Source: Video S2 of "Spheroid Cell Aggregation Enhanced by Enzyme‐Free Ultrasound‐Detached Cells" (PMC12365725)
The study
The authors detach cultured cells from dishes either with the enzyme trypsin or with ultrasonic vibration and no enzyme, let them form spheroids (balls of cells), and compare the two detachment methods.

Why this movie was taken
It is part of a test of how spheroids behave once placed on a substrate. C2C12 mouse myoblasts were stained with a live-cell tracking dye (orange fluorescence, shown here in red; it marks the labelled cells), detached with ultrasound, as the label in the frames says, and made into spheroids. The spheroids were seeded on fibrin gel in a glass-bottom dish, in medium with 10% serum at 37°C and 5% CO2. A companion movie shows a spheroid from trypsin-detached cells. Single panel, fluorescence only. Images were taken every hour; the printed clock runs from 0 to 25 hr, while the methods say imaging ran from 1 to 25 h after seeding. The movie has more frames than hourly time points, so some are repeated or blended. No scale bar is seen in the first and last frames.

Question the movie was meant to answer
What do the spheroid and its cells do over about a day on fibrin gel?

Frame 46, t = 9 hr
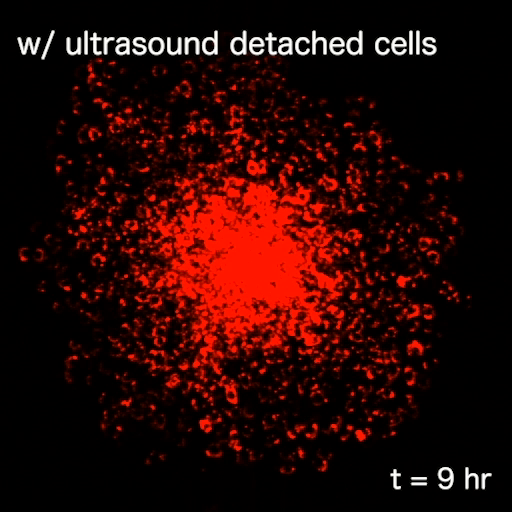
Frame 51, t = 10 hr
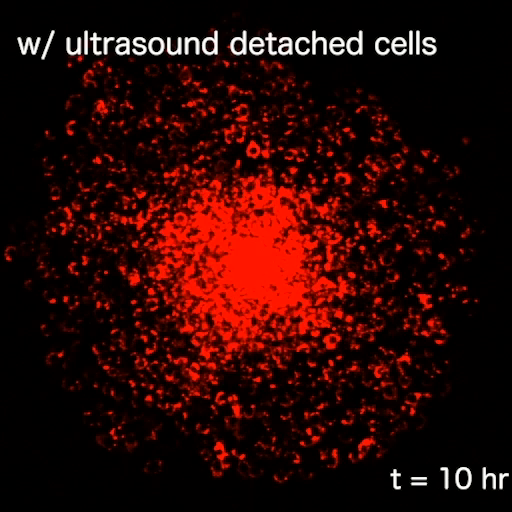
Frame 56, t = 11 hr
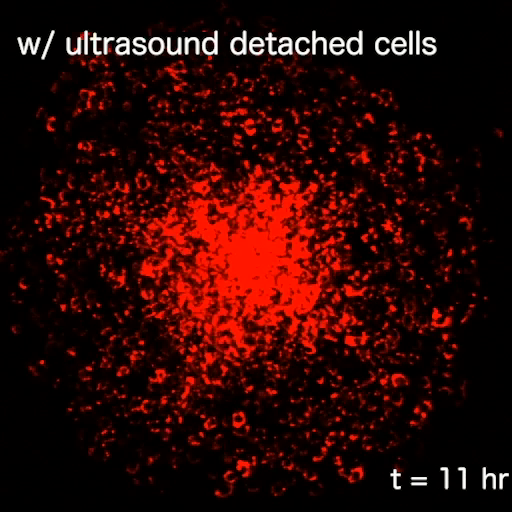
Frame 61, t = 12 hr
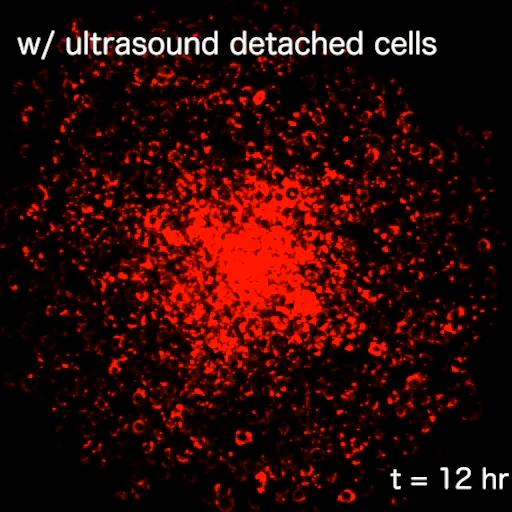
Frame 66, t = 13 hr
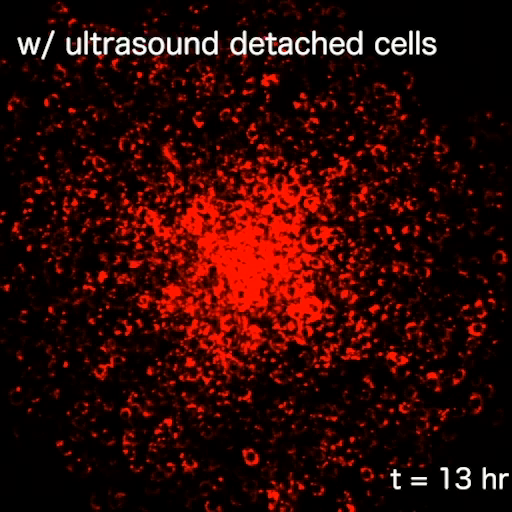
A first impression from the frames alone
Most of the spreading slow zone could be speed sorting, but the fall seems steeper than sorting predicts. Seen (from earlier notes): just outside the mantle the typical step falls from about one cell width per hour at 8-10 hr to about a third at 14-16 hr, and midway out from about one at 11-13 hr to about a third at 17-19 hr, while the farthest cells stay fast. Kinematics: if myoblasts leave at about the same time and each keeps its own speed, speed at a place is distance divided by elapsed time. Local speed then falls with no cell slowing down. Inference: that model predicts a fall to roughly 0.6-0.7 at each place, against about 0.3 reported. Sorting is therefore a strong null explanation, but later departure, real slowing or loss of direction seems needed as well. The notes name crowding and loss of fast cells but do not separate these models.

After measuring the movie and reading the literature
Fast cells may simply outrun slower ones
As two balls of muscle-precursor cells spread on a gel, most of the early fall in local speed can be explained by fast cells outrunning slow ones; late in both movies the flow departs from this and a weak inward signal appears, but no single cell was followed going back.

Two things first. No single cell could be followed, so no claim here is about individual cells; and the test of persistence over three images failed.

The first reader saw myoblasts outside the core taking shorter hourly steps and asked whether fast cells simply outrun slow ones. If each cell keeps its speed, slow cells are what remain near the core, and local speed falls though no cell slows.

The movie has 26 true hourly images, each held for five frames; so has the trypsin companion. Ring-by-ring correlation finds outward motion well above rotated controls. Local speed falls in both. A fall to a third is found in two of seven ultrasound comparisons (0.34, 0.31); of 13 ring comparisons with an interval over both movies, one is steeper than sorting. The claim that the fall is too steep for sorting is thus mostly not supported by the ratios.

A second test needs no departure times. Under sorting, the place where cells move at 10 px/h must itself move out at 10 px/h. Lines of 10, 12 and 14 px/h are compatible with sorting in six of six cases, but five of the six also allow slowing. Following the flow from 7.5-11.5 h, none of ten paths slows; several speed up, which strict sorting does not predict. Sorting is the likely main cause of the early fall, not a proven one.

Later, something is added. The 8 px/h line moves too fast for sorting in both movies, narrowly in the ultrasound one. Four of nine late flow paths slow in the ultrasound movie, none of nine in the trypsin movie. At 22-24 h a weak inward signal is present in four of four movie-rings (2.8-3.9 SD above zero, about 2 SD above the same-time control where compared), still smaller than the outward one. Simulated sorting or slowing gives none; simulated reversal along the radius does. Against this, the sideways control is biased low, one ring showed some inward signal already at 11-13 h, and dye moving inside cells could mimic it. More near-zero steps also appear, but simulated sorting gives that too, so it is not evidence.

Day-1 phase contrast shows cells aligned along radii near the centre, which would suit reversal along an axis; that link, and crowding as cause, are untested.

The source paper reports flattening and outward migration only. The nearest paper opened has inward waves in confined aggregates. What is left as new is a partial separation of sorting from slowing, and a tentative late inward signal in two spheroids.

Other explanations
1. Sorting alone throughout (0.2): v* 8 excluded in 2 of 2 but narrowly; no inward lobe in simulation. 
2. Every cell slowing late, no reversal (0.2): fits v* 8 and US flow lines (4 of 9), not TR (0 of 9); simulation gives no inward lobe. 
3. Late departure of slow cells, as a contribution (0.4): core's saturated area shrinks from about 8-9 h; simulated v* 8 gave 7.8 px/h, so it does not by itself explain the fast line; no inward steps. 
4. Crowding or contact inhibition as the cause of B (0.4): untested; density not measurable with saturated, fading dye. 
5. Random turning (0.15): simulation gives equal sideways lobe; not seen, but sideways control is biased low. 
6. Inward lobe is an artefact or not whole cells (0.35): about 2 SD over equal-time control, few sectors, many windows; steps are about a cell length, so dye vesicles moving inside radial cells, debris, focus change, cells above the layer or gel recoil could give it. Held frames and global drift do not.

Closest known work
Nearest opened: PMC11285874, cell aggregates on gels; unconfined spreading is outward, inward waves appear under adhesive confinement (about 15 um/h). Same: radial spreading and inward motion. Differs: here unconfined, late, in the dispersed zone, and only a weak correlation signal. 
PMC3184095: glioblastoma aggregates, diameter grows linearly over 8 h; no inner-zone speeds. 
PMC4509518: contact inhibition, fibroblast speed falls with contacts; would cover slowing. 
PMC10019763: C2C12 monolayers as active nematics; isolated cells move along their long axis; stacked layers move antiparallel. 
PMC9120158: antiparallel endothelial streams on grooves. 
PMC11132034: 3T3 inward radial migration under confinement. 
Left as new: a test that partly separates sorting from slowing in spheroid spreading, and a tentative late inward signal without confinement. Search covered openly licensed titles and abstracts only.

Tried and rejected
V* 6 iso-speed test: its own sorting control failed. Near-zero rise as evidence of slowing: simulated sorting gives it too. In-versus-tangential P values: not used, because tangential correlation is negative at equal time and some early windows also came out 'significant' (US r 150-200, 11-16 h; US r 100-150, 11-13 h; TR r 100-150, 8-10 and 14-16 h). Single-pair Cartesian peaks: noisy at large radius. Lag-2 persistence: correlations mostly 0.02-0.14, unreadable. Three-frame correlation: failed. Kymographs: outward front clear, no resolvable inward track. Dye mass as density: core saturated, signal falls after 13-14 h. No scale bar; px kept.

